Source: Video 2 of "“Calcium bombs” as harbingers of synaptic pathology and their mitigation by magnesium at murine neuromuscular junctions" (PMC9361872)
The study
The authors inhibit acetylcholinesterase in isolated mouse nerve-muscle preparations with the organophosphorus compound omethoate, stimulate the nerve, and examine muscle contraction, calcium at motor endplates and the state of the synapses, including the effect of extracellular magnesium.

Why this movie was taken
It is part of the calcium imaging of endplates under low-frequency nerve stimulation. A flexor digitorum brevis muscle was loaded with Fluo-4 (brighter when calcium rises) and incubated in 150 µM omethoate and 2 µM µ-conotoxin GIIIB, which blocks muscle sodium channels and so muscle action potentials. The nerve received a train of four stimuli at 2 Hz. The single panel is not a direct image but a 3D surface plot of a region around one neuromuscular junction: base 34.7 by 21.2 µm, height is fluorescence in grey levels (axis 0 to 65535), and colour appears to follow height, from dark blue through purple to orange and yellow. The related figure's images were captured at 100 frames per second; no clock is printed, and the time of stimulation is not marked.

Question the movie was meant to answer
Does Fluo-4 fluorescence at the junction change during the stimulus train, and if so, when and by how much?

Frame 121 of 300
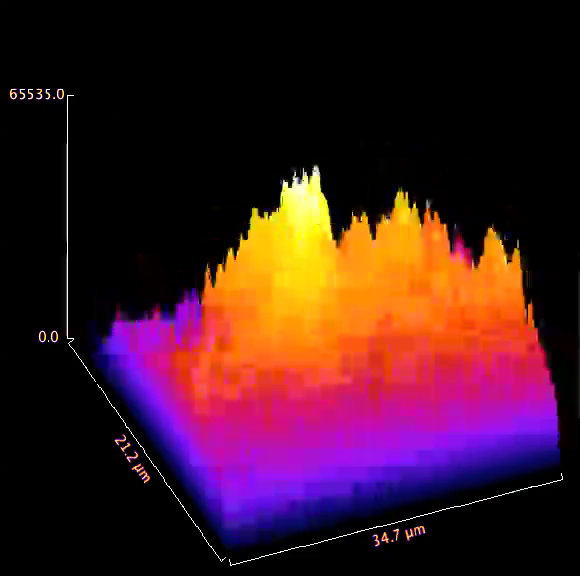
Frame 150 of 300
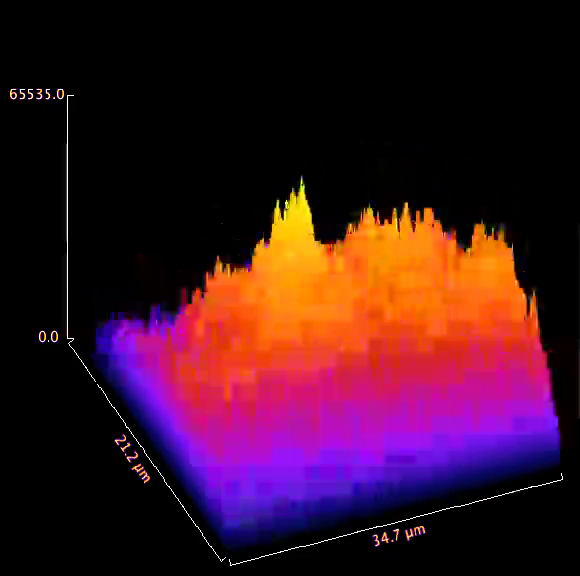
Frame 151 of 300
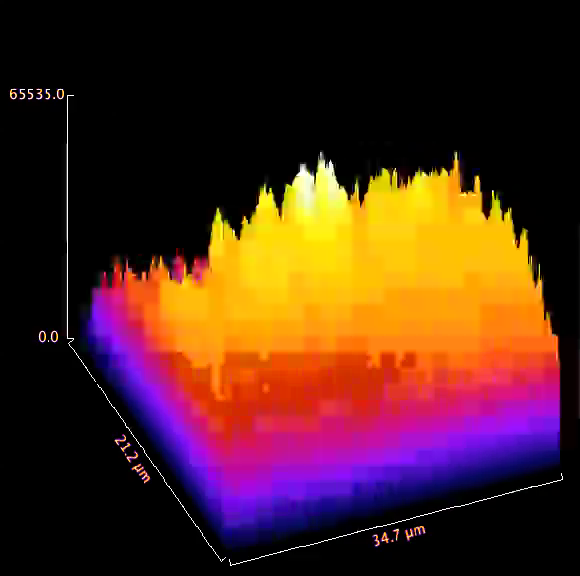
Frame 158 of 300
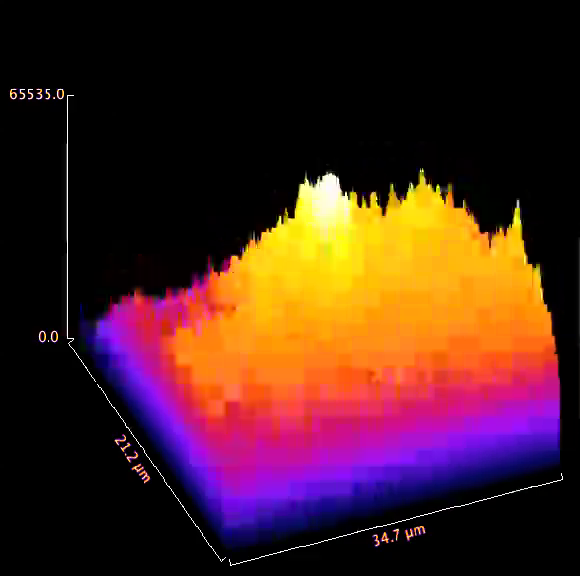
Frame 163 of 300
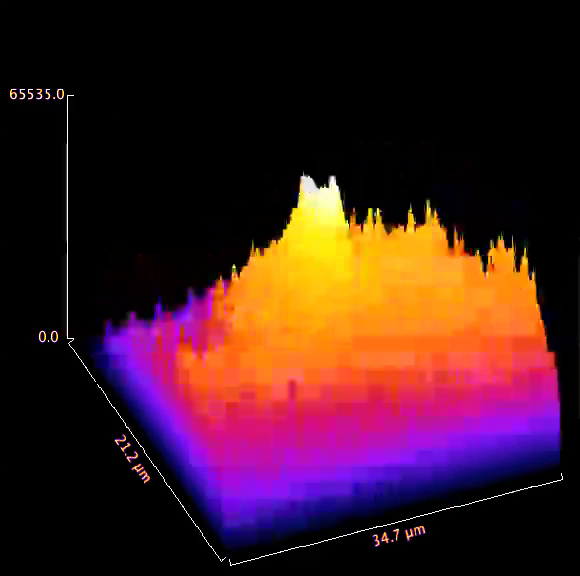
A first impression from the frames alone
The fourth stimulus leaves the patch with a shorter, lower calcium plateau than the second or third, so accumulation may already be turning over. Seen: about 360–370 ms after onset (10 ms per frame) the patch is still close to the top of the scale after stimulus 2 (frame 137) and stimulus 3 (frame 188). By 390 ms after stimulus 4 (frame 240) it is clearly lower and flat-topped. The same order holds later: frame 254 (530 ms after stimulus 4) stands below frames 150 and 200 (490 ms after stimuli 2 and 3), more than the extra 40 ms seems to explain. Yet the patch entered stimulus 4 at its highest starting level. Simple summation or saturated removal predicts the opposite. Inference: the slow component may be running down through partial emptying or calcium-dependent inactivation of a local store, nicotinic desensitisation, less transmitter release, or faster removal. My notes stressed stepwise build-up and treated the fourth decay as within range, so this qualifies them.

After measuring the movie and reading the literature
A calcium patch dips slightly after pulse four
At one nerve-muscle junction with its acetylcholine-degrading enzyme blocked, a lingering calcium patch is a little lower late after the fourth nerve pulse than after the third, but it does not fade faster, and one junction in one movie cannot show that it is running down.

The claim needs repeats that this material does not hold: raw traces of the patch, other endplates, longer trains and drug tests. What follows is one endplate, one train and one fourth response.

With acetylcholinesterase blocked, each nerve pulse exposes the endplate to acetylcholine for longer, and calcium rises locally in the muscle fibre. Here each of four pulses gives a brief broad flash and a narrow patch that outlasts it. The question was whether the patch already weakens after the fourth pulse.

Part of this is seen. At 350-450 ms the fourth response lies below the third in 6 of 6 patch measures, and 5 of 6 pass a limit that allows for the windows searched. These measures share one rendered movie. The limit is lenient, because a neighbouring control region passes it too. My first reading, that the gap was mostly sampling, did not survive this test.

Other parts are weaker. Against the second response, 5 of 6 measures place the fourth lower, but crest height does not. In three of the colour-based measures the third is also below the second, so the fourth does not stand apart. The fourth is not generally shorter: the decay constants of pulses 2 to 4 are 414, 445 and 438 ms, and time above 50 pixels is 400, 430 and 420 ms, although at a 60-pixel level it is shorter. By crest height the gap to the third closes by 450-490 ms; by hump-subtracted height and by green value it does not. The chosen frames enlarged the gap, since 137 and 188 are upward flickers and 240 a downward one.

The patch did enter the fourth pulse at its highest level, with shrinking steps. A signal that sums and nears a plateau, with modest variation between responses, accounts for most of this. Early run-down stays possible, and so do slight focus change and the skyline view, in which the patch shifts about ten columns between trials. Store emptying, desensitisation, reduced release and faster removal are all untested.

The source paper plots the mean of the same region (Fig 3D). There the second decay is the highest, and the third and fourth reach the same level by 490 ms. This speaks against a run-down of the whole region, but it averages over the patch. The text discusses neither the patch nor the fourth decay. The nearest known result is in the same paper: contractures after tetanic trains are refractory for minutes (Figs 1 and 2). That differs in stimulus, timescale and readout. Videos 3 and 4 hold a single tetanus each and cannot test repetition. What is left as new is a small late dip in one patch.

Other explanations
1. Early run-down of the slow component (store emptying or inactivation, desensitisation, less release, faster removal). For: the late deficit against stimulus 3 despite the highest start, which strict linear summation does not predict; 5 of 6 measures also below stimulus 2. Against: decay not faster, early crest plateau not reduced, whole-region trace not reduced against stimulus 3, n = 1. No measurement separates the four mechanisms. About 0.2.
2. Contraction, focus or projection. For: the patch moves about 10 screen columns between trials (median 296/295/303/305); the skyline shows only the tallest point along each line of sight; motion correction was in-plane only; the neighbouring control region also differs between trials. Against: stimuli 3 and 4 sit at nearly the same column. About 0.2.
3. Bleaching or drift: Fig 3D ends slightly below zero while the neighbouring hump crest is about 180 px late against 176 at baseline. Too small alone.
4. Display ceiling: white patch pixels at peaks, few at 300-400 ms (74-182 px); does not explain the late gap.
5. Compression noise: the crest result is stable over four silhouette thresholds.

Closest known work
Nearest: PMC9361872 (opened, source). Same region and train averaged in Fig 3D; aftercontractions refractory at 5-20 s intervals after tetani. What is left as new is only a small late deficit of a sub-region after the fourth of four 2 Hz stimuli, at one endplate. PMC9826304 (opened, passages): donepezil, same laboratory and muscle; sustained endplate Fluo-4 signal after a tetanus in one imaging experiment; synaptic depression (fourth to first EPP, 1 Hz) not significantly altered; no patch-level calcium over a train of four. PMC8624975 (opened, passages): model of mouse fibre calcium in which release for later action potentials is much reduced at 10 ms spacing; non-linear summation is ordinary, but this is not endplate calcium. Zayas 2007 and Zhu 2011, cited by the source, were not found by search and not read.

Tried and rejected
First conclusion, that the gap was mostly sampling noise: dropped after the window-corrected test. Fire-LUT inversion: poor match (mean RGB distance about 21). Fixed-box crest: replaced by a tracked crest because the patch moves. First bootstrap and the window-corrected test include within-trial noise only; the control region passes the second, so neither is treated as proof of a stimulus effect. Videos 3 and 4 show one response episode each. Folders other1 and other6 were present in the sandbox, not opened by me and not analysed.

